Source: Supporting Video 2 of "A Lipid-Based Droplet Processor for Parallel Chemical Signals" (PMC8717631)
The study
The authors build cell-free, tissue-like structures from aqueous droplets joined by lipid bilayers, and test how chemical signals move between compartments and the surrounding water through alpha-hemolysin (αHL) protein nanopores.

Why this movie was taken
It tests signal output from a two-compartment structure in water. No living cells are filmed. A lipid-containing oil drop hangs on a Teflon-coated silver wire loop (wire 76 µm thick) in aqueous buffer. Inside are two aqueous compartments: a smaller signal release compartment (250–300 µm across), loaded with 1 mM 2-NBDG, a small dye-labelled glucose analogue, and a larger signal transmission compartment (500–650 µm), containing 200 µg/mL purified αHL monomers, which can form pores in bilayers. To reach the outside, 2-NBDG would have to cross two bilayers. Imaging is bright-field, so the dye is followed without fluorescence. The file opens with a title card; time is printed in minutes, and the last frame reads 10 min. The frame interval is not stated.

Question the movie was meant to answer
Does the distribution of 2-NBDG among the two compartments and the surrounding water change over time, and if so, how and how fast?

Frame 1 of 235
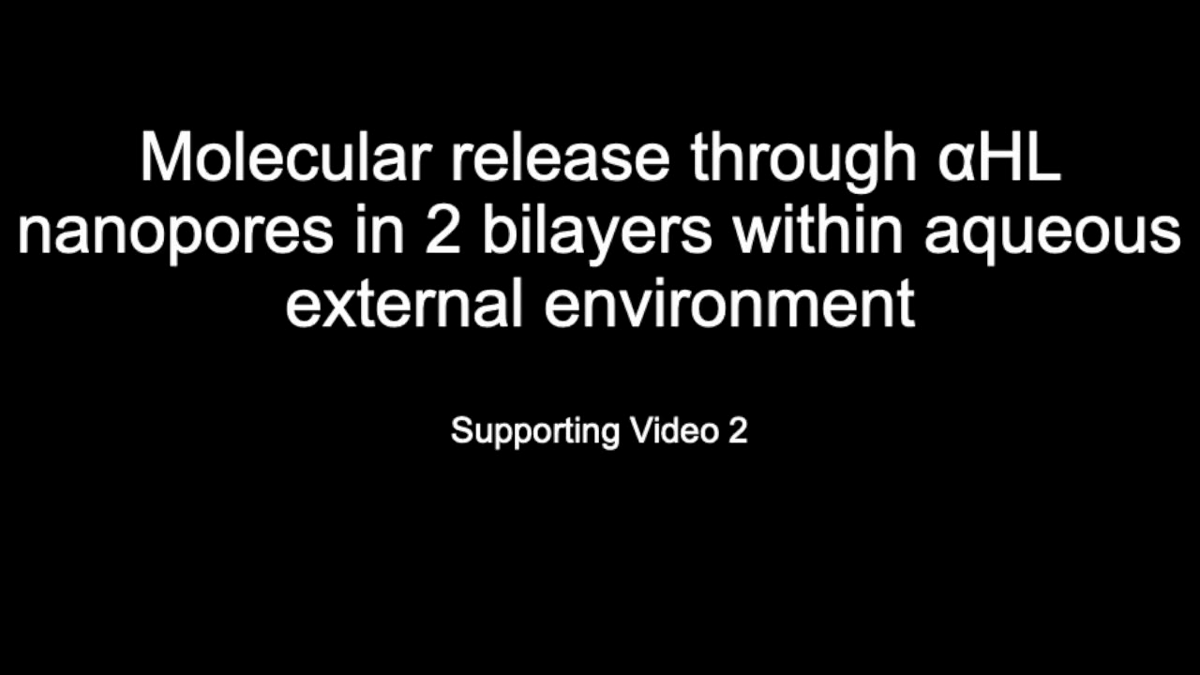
The system is a cell-free mimic of signalling tissue: two aqueous compartments in a lipid-containing oil drop, hung on a wire loop in buffer. Lipid monolayers coat each water-oil interface, and where two meet and exclude the oil they zip into a bilayer. One bilayer should join the small release compartment to the larger transmission compartment, and a second should separate the latter from the outside water.

2-NBDG, a polar glucose analogue, should cross bare bilayer very slowly. The αHL monomers in the transmission compartment can bind either membrane; in other work they assemble into heptamers whose β-barrel spans the bilayer, with a constriction about 1.4 nm wide, probably enough for 2-NBDG to pass. Transport would be passive, down the concentration gradient, with the transmission compartment as both relay and source of pores.

The experiment asks whether dye leaves the release compartment, builds up in its neighbour and reaches the bath. Gradual loss would fit pores, whereas sudden mixing would suggest bilayer rupture; without a pore-free control here, slow leakage also remains possible.

No compartment is visible yet: this frame is a title card, whose wording states the authors' conclusion, so the starting dye distribution is still unknown.

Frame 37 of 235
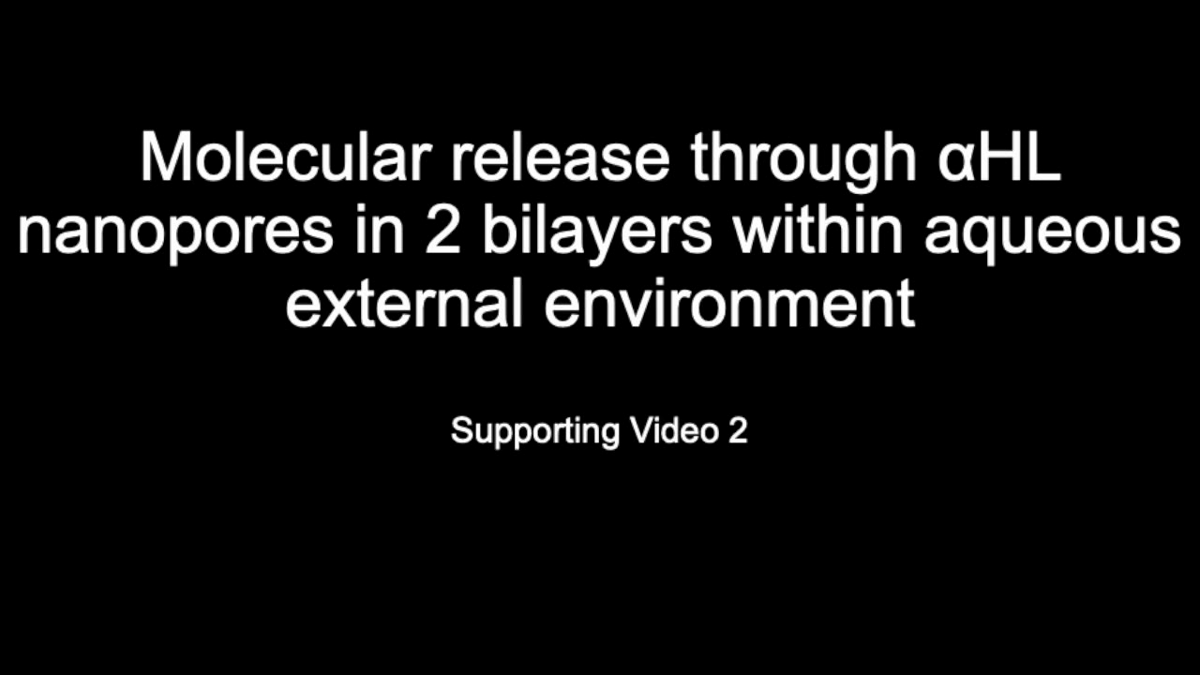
The two compartments and their bilayers are still out of view: the title card is unchanged, so this interval says nothing about whether 2-NBDG has begun to leave the release compartment. The card carries no clock either, so these frames should not be counted as experimental time; any rate of transfer has to be read from the printed minutes once the droplets appear.

One point matters for that first view. αHL can probably start binding and assembling as soon as the transmission compartment touches a lipid interface, and dye can start crossing once a bilayer forms with working pores in it. The first image of the structure may therefore not be a true zero, and some 2-NBDG could already sit in the transmission compartment.

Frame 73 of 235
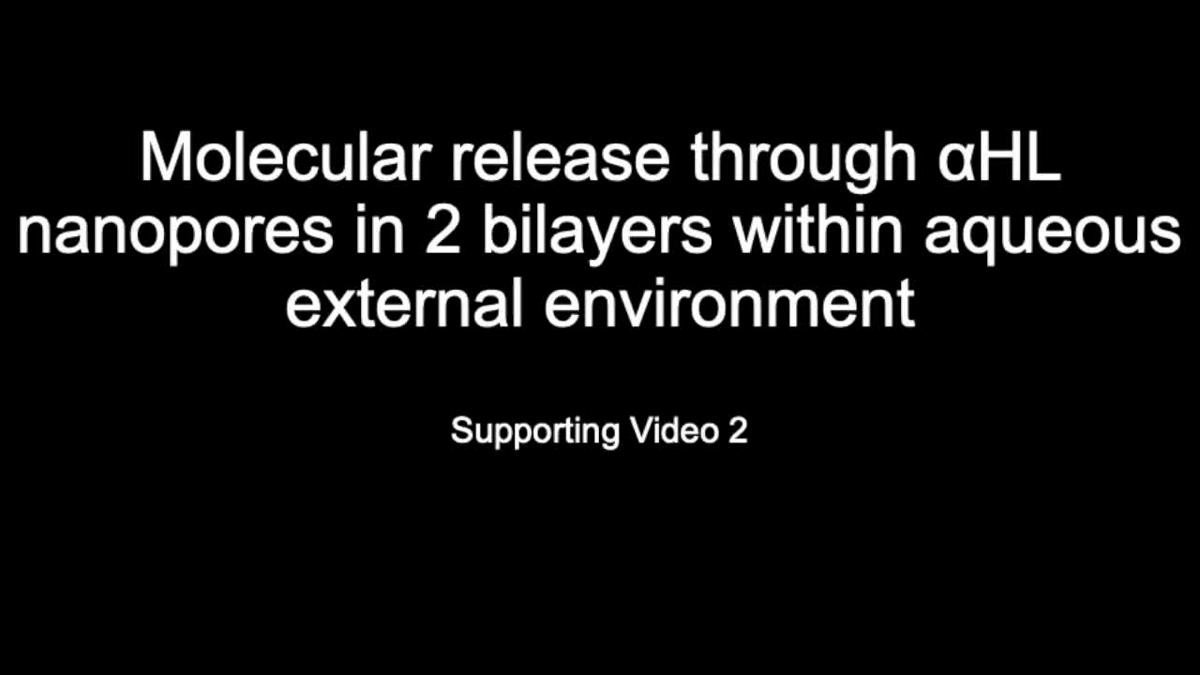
The two compartments are still not shown: the title card is unchanged, so there is still no evidence of where the 2-NBDG is or whether either bilayer conducts it.

The stated sizes do suggest what to expect. If both compartments are roughly spherical, the transmission compartment holds about 5 to 18 times the volume of the release compartment. Dye shared evenly between them would therefore fall from 1 mM to roughly 0.05–0.2 mM, and anything reaching the bath would be diluted far more. Fading of the release compartment should thus be the clearest bright-field readout, with at most a faint tint in its neighbour and probably nothing visible outside. A pale release compartment alone would show that dye crossed the first bilayer; showing passage through the second would need the transmission compartment to gain dye and then lose it, or to stay clearer than dilution alone predicts.

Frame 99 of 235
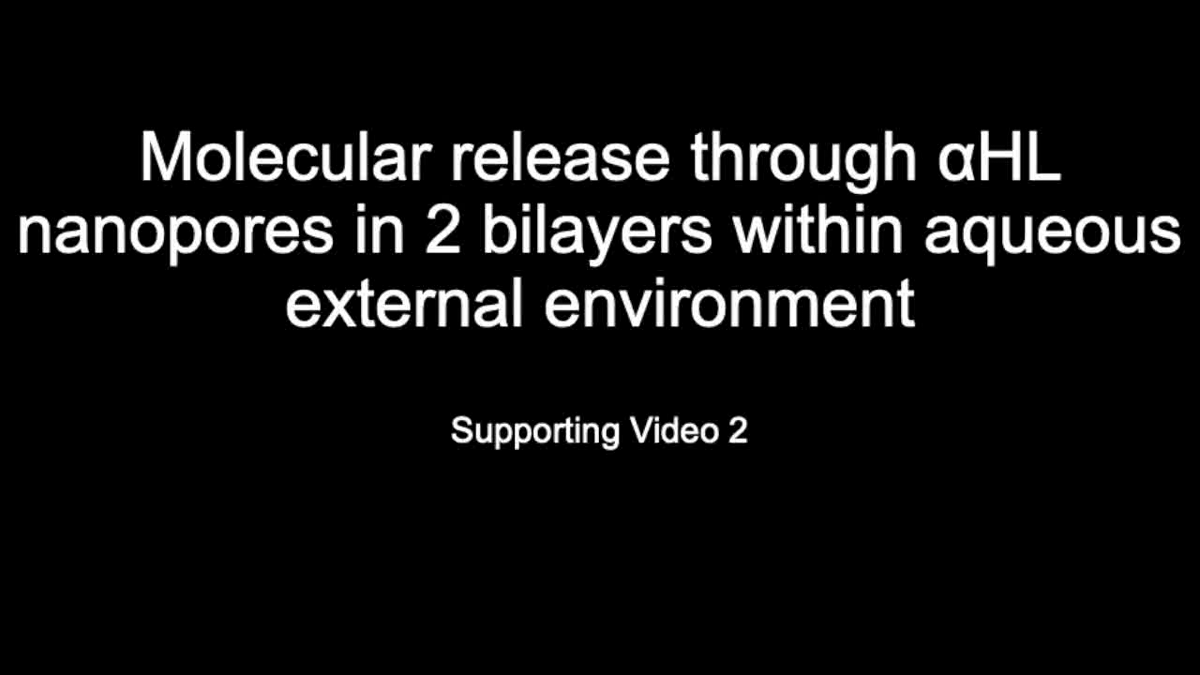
The two compartments remain out of view behind the unchanged title card, so this interval gives no evidence that 2-NBDG has moved or that either bilayer carries working αHL pores.

One expectation can be set before they appear. A molecule as small as 2-NBDG probably diffuses at about 500 µm²/s in water, so it should even out within seconds in the release compartment and within some tens of seconds in the larger transmission compartment. If the bilayers are the bottleneck, the release compartment should therefore fade uniformly over minutes, at a rate set by the number of open pores and the bilayer area. A steep dye gradient inside a compartment would instead suggest very fast entry, as after a bilayer rupture.

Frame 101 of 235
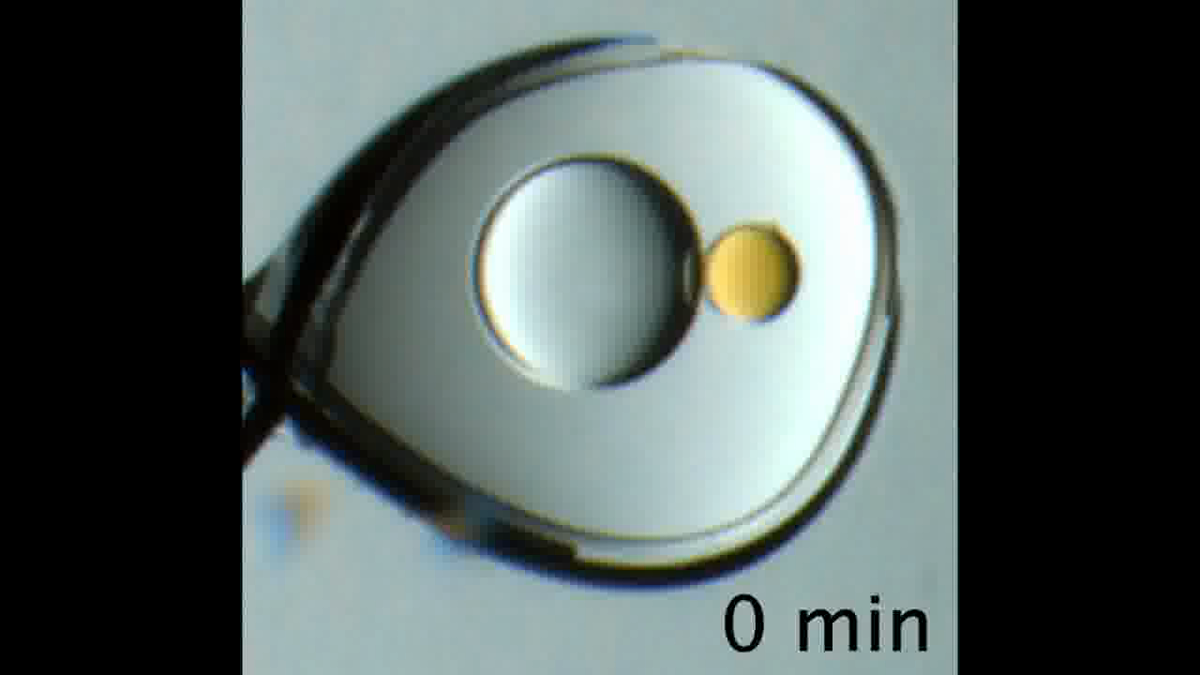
At the printed 0 min, 2-NBDG is still concentrated in the release compartment: the small droplet absorbs strongly and evenly, while its larger neighbour and the bath show no visible dye. The earlier worry about a head start is therefore weakened, although a trace in the transmission compartment would be hard to see.

The two compartments meet at a narrow contact without merging, so a lipid barrier is keeping their contents apart, probably the first bilayer, with few αHL pores yet open or little time for dye to cross. The transmission compartment's outline sits well inside the oil drop's edge, so its bilayer with the bath probably lies above or below, facing along the line of sight. The release compartment might also touch the bath there, which would give dye a shortcut.

The transmission compartment is about 2.3 times wider, or roughly 12 times larger in volume if both are spheres, so equal sharing would leave about 0.08 mM dye in each.

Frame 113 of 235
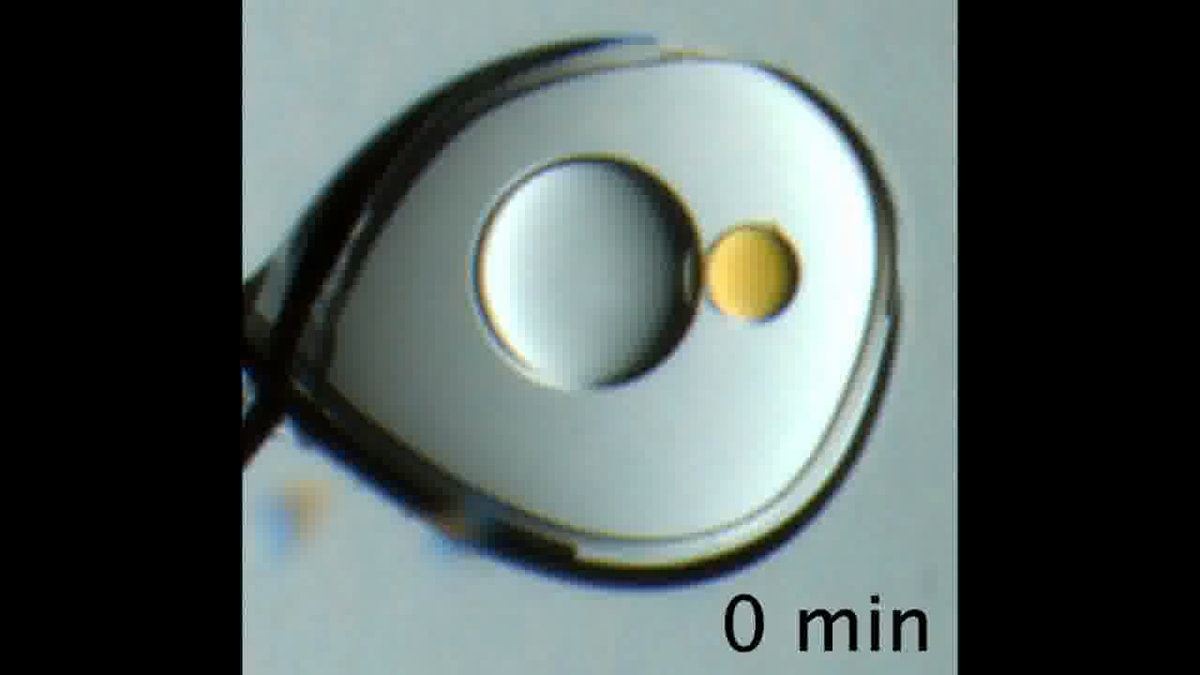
The structure shows no visible change: the release compartment still holds its 2-NBDG at the same even density, the transmission compartment and bath show no detectable dye, and the two compartments remain joined but unmerged. The printed time stays at 0 min, so these frames may be one held image or span only a fraction of a minute. They therefore cannot show that the bilayers are tight or that αHL pores are still closed to the dye.

If some real time did pass, αHL could be binding and assembling at the shared membrane without any bright-field sign, and the first dye to cross would be diluted below visibility in the larger compartment. The contact is narrow compared with either compartment, so the small bilayer area probably limits how many pores can connect them. That would favour a fade over minutes, which the later time points can test.

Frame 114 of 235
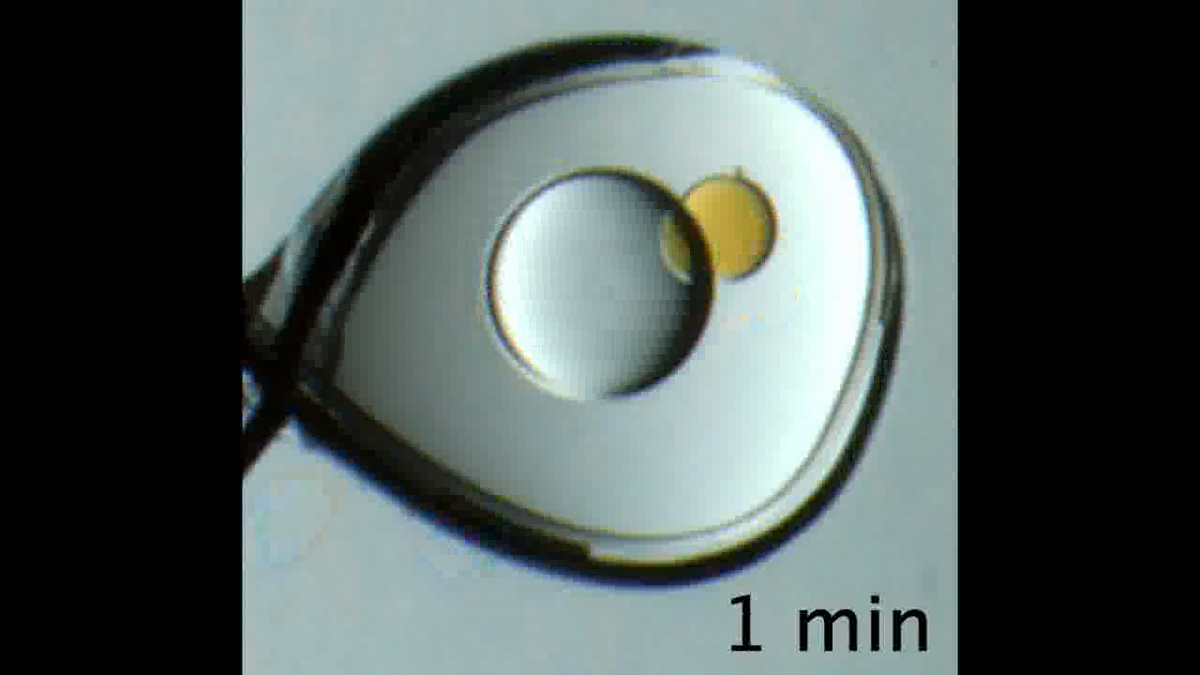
In the first minute the two compartments draw into a much broader apparent contact, while 2-NBDG stays concentrated in the release compartment. The pair has turned together within the oil, and the release compartment, which barely touched its neighbour at 0 min, now overlaps its margin. Lipid monolayers probably zipped together and squeezed out oil, enlarging the first bilayer; the smaller compartment's higher Laplace pressure would make that membrane bulge into the larger one. Alternatively, the release compartment slid partly above or below its partner, so the bilayer area cannot be measured.

The dye within the overlap has a sharp curved edge, so it is most likely the release compartment seen through or bulging into its neighbour, not dye that has crossed. The rest of the transmission compartment remains clear, which rules out large-scale mixing by rupture.

My earlier view of a narrow, area-limiting bilayer now looks doubtful: the first bilayer may have formed or grown only in this minute, giving αHL more membrane for pores.

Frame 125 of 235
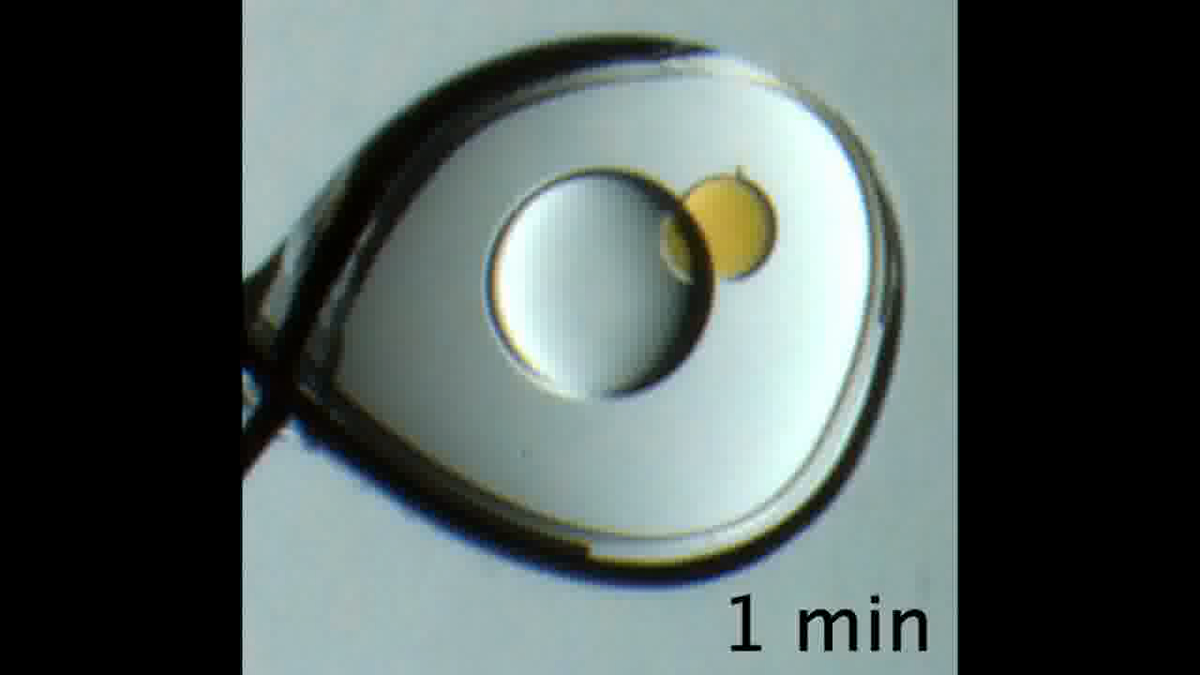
The structure does not visibly change: the release compartment keeps its 2-NBDG, the same sharp arc bounds the overlap with its neighbour, and the rest of the transmission compartment and the bath stay clear. The slight shift in the dye's tint comes with the video's compression clearing, so it should not be read as early loss through αHL pores.

The printed time remains 1 min and neither compartment moves, even though the pair shifted markedly between the 0 and 1 min views. This is probably one still held on screen, with the movie stepping about once per minute. On that reading, the stillness says nothing about membrane tightness, and any rate has to come from comparing successive printed minutes. It also means the compartments' rearrangement could have been gradual or abrupt within that first minute, so the movie cannot say how quickly the shared bilayer formed or grew.

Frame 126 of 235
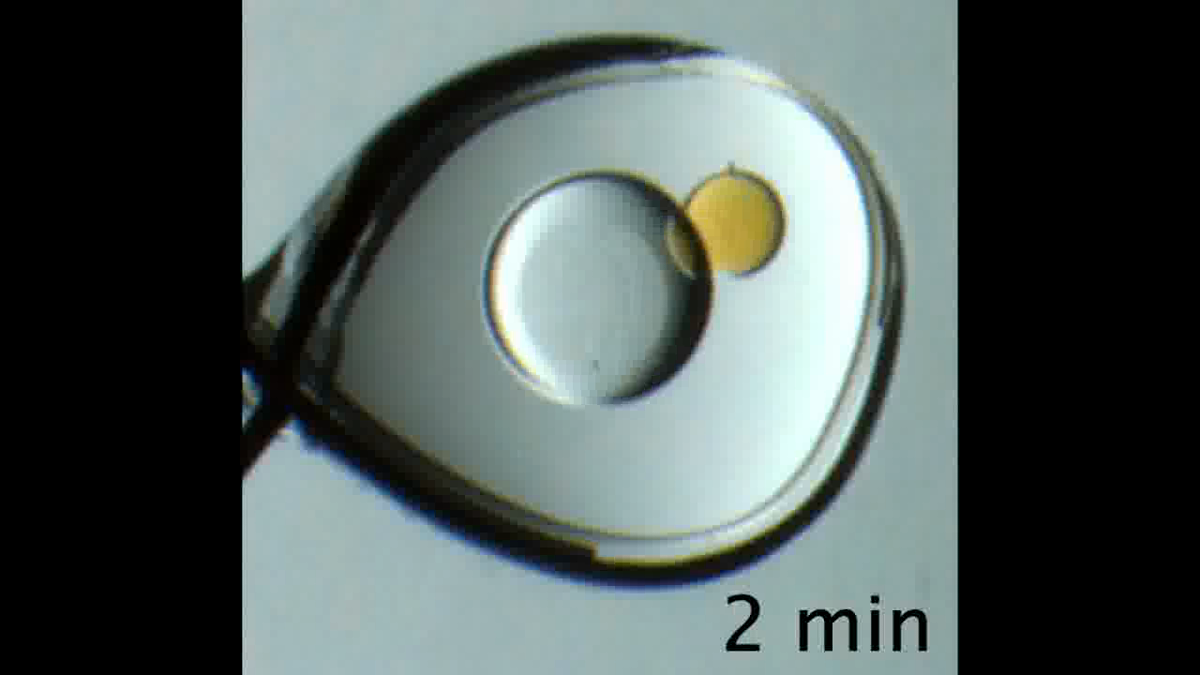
Between 1 and 2 min the transmission compartment probably forms its bilayer with the bath. A broad, evenly toned disc, roughly two-thirds of the compartment's width, now occupies its centre, where the shading had graded smoothly from side to side. A curved droplet bends light, whereas a flat membrane pressed against the outer interface bends it little, so this looks like the two lipid monolayers draining the oil between them and zipping together. A change of focus or compression remains possible, and the disc should persist if it is a membrane.

My earlier assumption that this bilayer already existed at 0 min now looks doubtful; the exit route may have opened only in this minute.

The release compartment keeps its 2-NBDG at about the same density, its sharp arc still bounds the overlap, and its neighbour stays clear. Any αHL pores have therefore not yet passed enough dye to see, and both compartments remain unmerged.

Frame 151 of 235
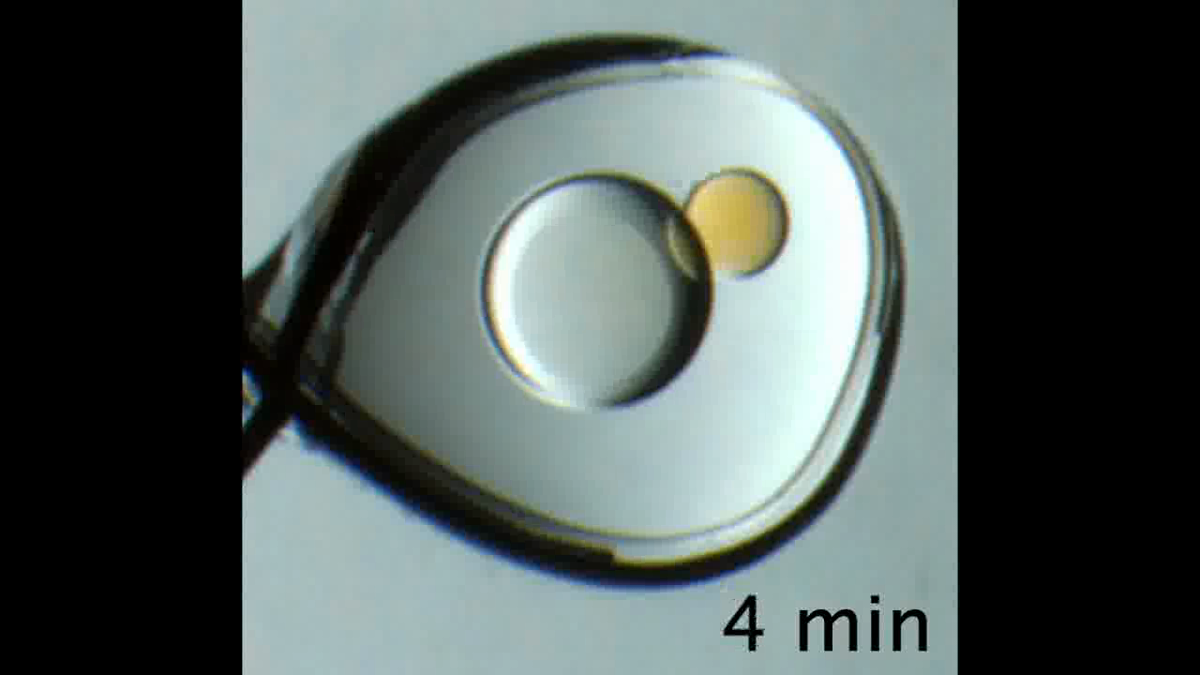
2-NBDG is beginning to leave the release compartment for the transmission compartment. The dye's absorbance holds through 2 min, then falls by about an eighth at 3 min and by at least a fifth at the start of the 4 min view, where video compression still hides part of the fade. The release compartment widens by only a few per cent, too little for dilution by water to explain the loss. Meanwhile the centre of its neighbour takes on a very faint, fairly even tint from 3 min.

This slow start with both compartments intact fits αHL assembling into pores in the shared bilayer and letting dye diffuse down its gradient, rather than rupture. In other droplet pairs, riboflavin, a molecule of similar size, was detected across the bilayer only when αHL was present (PMC7736871). The same study saw a smaller, more hydrophobic NBD dye cross slowly without pores, so leakage through bare lipid remains possible here.

The flat central disc in the transmission compartment persists through 4 min, which strengthens the view that it is a bilayer with the bath. The bath itself shows no detectable dye, although dilution would hide it, so export across that second membrane is not yet shown.

